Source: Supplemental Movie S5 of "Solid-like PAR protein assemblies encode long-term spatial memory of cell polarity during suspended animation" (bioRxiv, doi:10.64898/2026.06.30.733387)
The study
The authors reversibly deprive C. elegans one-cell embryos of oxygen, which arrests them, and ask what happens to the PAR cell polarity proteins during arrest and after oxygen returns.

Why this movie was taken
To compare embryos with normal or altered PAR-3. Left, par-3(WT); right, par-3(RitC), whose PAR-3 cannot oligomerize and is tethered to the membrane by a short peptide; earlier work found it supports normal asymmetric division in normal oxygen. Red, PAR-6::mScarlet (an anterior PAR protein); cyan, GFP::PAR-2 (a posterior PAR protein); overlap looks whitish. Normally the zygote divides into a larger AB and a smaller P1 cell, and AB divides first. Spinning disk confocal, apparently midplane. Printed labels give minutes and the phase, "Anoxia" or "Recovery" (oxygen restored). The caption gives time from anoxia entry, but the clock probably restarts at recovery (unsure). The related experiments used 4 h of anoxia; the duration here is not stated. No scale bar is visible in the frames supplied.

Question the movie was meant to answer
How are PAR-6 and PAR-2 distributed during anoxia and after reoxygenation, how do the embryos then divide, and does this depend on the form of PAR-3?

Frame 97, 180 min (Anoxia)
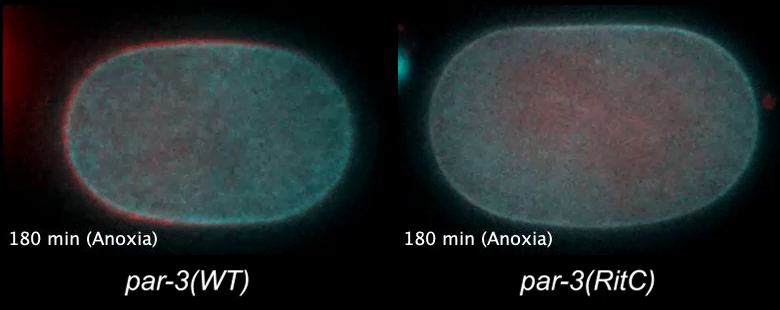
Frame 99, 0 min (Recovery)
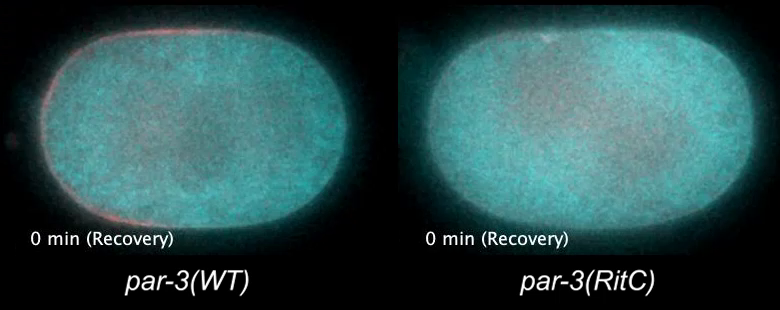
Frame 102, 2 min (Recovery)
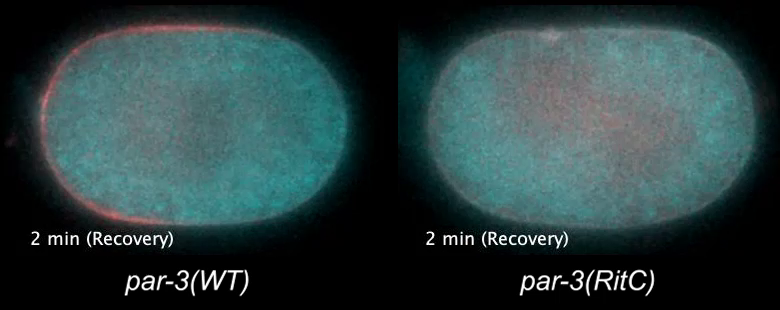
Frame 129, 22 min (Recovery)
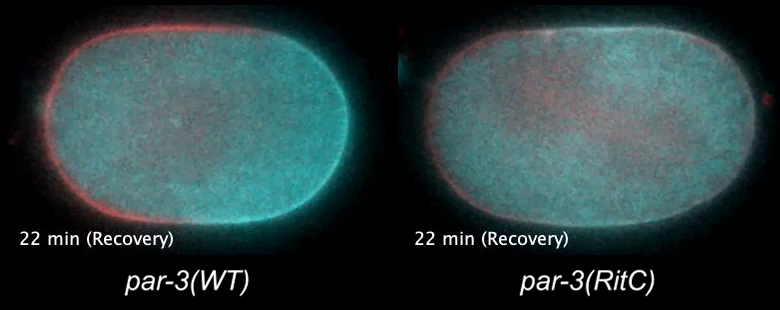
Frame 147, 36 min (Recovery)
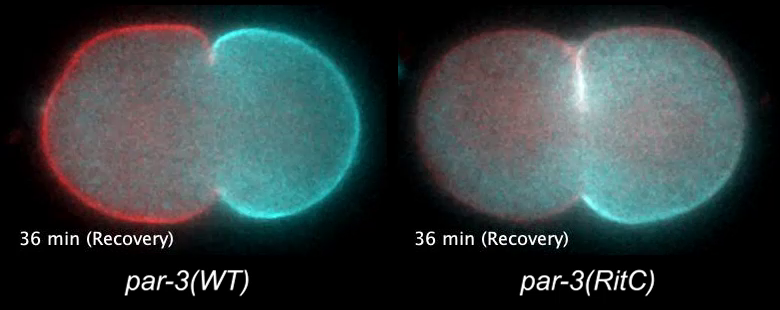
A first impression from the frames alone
PAR-2 reloads as the central nucleus-like area loses its outline, and at the same time in both genotypes. Seen: a rounded, signal-poor area near the WT centre is visible from reoxygenation through about 18 min. By 22 min it is no longer distinct, the centre looks relatively PAR-6-richer, and PAR-2 lines the posterior membrane. RitC starts loading PAR-2 at about the same time, although in the wrong place. Inference: the area is probably a nucleus or paired pronuclei, and its loss may be nuclear envelope breakdown, so PAR-2 loading may be gated by mitotic entry. PAR-3 form would then affect where PAR-2 loads but not when. A single central nucleus would also support the initial WT furrow having been pseudocleavage.

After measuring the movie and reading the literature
PAR-2 starts returning around when the nucleus dissolves
In one normal worm egg recovering from oxygen loss, the rear-end protein PAR-2 begins returning to the cell edge at about the time the central nucleus loses its outline, and another egg pictured in the paper already has a strong PAR-2 cap with its nucleus intact, so loss of the nuclear boundary is probably not what starts the return.

When oxygen returns to an arrested worm zygote, PAR-2, which had lost its asymmetry, must go back to the posterior. The first reader saw a nucleus-like shadow fade as PAR-2 returned, in step in both genotypes, and suggested that mitotic entry gates the return. The decisive tests, a chromatin or envelope marker, CDK-1 manipulation and more embryos, are not available here.

The shadow is real in the one wild-type embryo. It lasts to 20 min, one sample longer than first noted, is ragged at 22 and gone at 24. A spindle-like dumbbell follows, and the furrow comes at 34-36 min. The same measure finds the AB and P1 nuclei and their loss before the second divisions. A nucleus that breaks down is the likely reading, and it makes the initial furrow probably pseudocleavage.

The relative timing is close. PAR-2 is faintly raised at 18 min and clearly at 20, when the shadow is unchanged within noise. But the half-times coincide: 21.4-21.7 min for PAR-2 and 21.5 for the shadow. The shadow's total change is only about four noise SDs, so a partial loss at 20 min could be missed. The movie therefore suggests, but does not prove, that PAR-2 starts first. A still in the source paper is stronger: a second wild-type embryo at 54 min has a bright PAR-2 cap and a round, intact nucleus. In one of one such images, breakdown was not needed for loading. Late prophase could still be the drive.

The RitC embryo loads PAR-2 at the same time within one sample, in two lateral bands. It shows no compact nucleus in recovery and has a diagonal two-lobed pattern from 10 min of anoxia. If it had already passed breakdown, shared timing favours recovered energy over a shared mitotic event. Yet both embryos furrow together, so its nucleus may simply lie out of plane. One embryo per genotype cannot show that PAR-3 form leaves timing unchanged.

Onset is later in the paper's average, about 32 min, for reasons the data do not settle. No other opened movie covers recovery.

The paper plots PAR-2 recovery and shows RitC mislocalization, but in the passages and figures examined does not relate reloading to breakdown. The nearest paper shows posterior PAR-1 and CHIN-1 loading after chromosome condensation, peaking around breakdown under CDK-1, without needing PAR-3. This is a probable, weakly sampled extension of that known coupling; cause is untested.

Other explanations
1. NEBD itself triggers PAR-2 loading. For: midpoints 21.4-21.7 vs 21.5 min. Against: PAR-2 visible at 20 min with an oval still present, Fig 5A cap with intact nucleus, no nucleus seen to break down in RitC recovery. About 0.10.
2. Time since oxygen, through ATP and kinase recovery, sets PAR-2 timing independent of cycle stage. For: 1 WT and 1 RitC load together though they look differently staged. Against: mean asymmetry rises steeply only after about 32 min in Fig 5B, versus 18-20 min here, but oxygen return and anoxia length may differ. About 0.40.
3. Shadow lost through focus change or display scaling. Against: outline changes gradually by a few px at 16-24 min, local ratios resist scaling, and an ordered dumbbell follows. The large display jump at recovery 0-2 min lies outside the window. About 0.07.
4. RitC nucleus out of plane, so both embryos are in prophase and the synchrony is trivial. For: both furrow at 34-36 min, odd if RitC had passed NEBD before arrest. Against: post-NEBD-like dumbbell from 10 min of anoxia. About 0.4, so RitC is weak evidence for any timing model.

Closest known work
Nearest, PMC12632793 (opened): zygote membrane PAR-1 and CHIN-1 rise after chromosome condensation, peak around NEBD and fall at anaphase; CDK-1 dependent and persisting in par-3(-). Same: posterior PAR membrane loading around mitotic entry, timing not needing PAR-3. Differs: normoxia, PAR-1/CHIN-1, not PAR-2 after anoxia. Left as new: only the relative timing of PAR-2 return and nuclear shadow loss in one recovering embryo.
PMC1343549 (opened): anoxic blastomeres arrest in interphase, prophase or metaphase and resume mitosis in air; no PAR proteins.
PMC4319824 (abstract only): CDK-1 and B-type cyclins promote PAR-6 stabilization.
PMC6584329 (abstract only): timed activation of PAR competence after oocyte maturation.
Five searches found nothing closer.

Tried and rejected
A clear 2-4 min PAR-2 lead, stated in my first draft: withdrawn, because half-times coincide and the shadow measure cannot resolve a partial loss. A fixed central ellipse: off the shadow and biased by gradients. Unrestricted darkest-disc search: jumps beside the cap after 22 min. Darkest-quarter shape in WT: contaminated by edge and cap. Posterior 45-degree RitC rim: missed lateral loading; sector map used instead. PAR-6 as nuclear marker: no clear outline in the zygote. WT staging from anoxia frames: no stable nucleus visible.

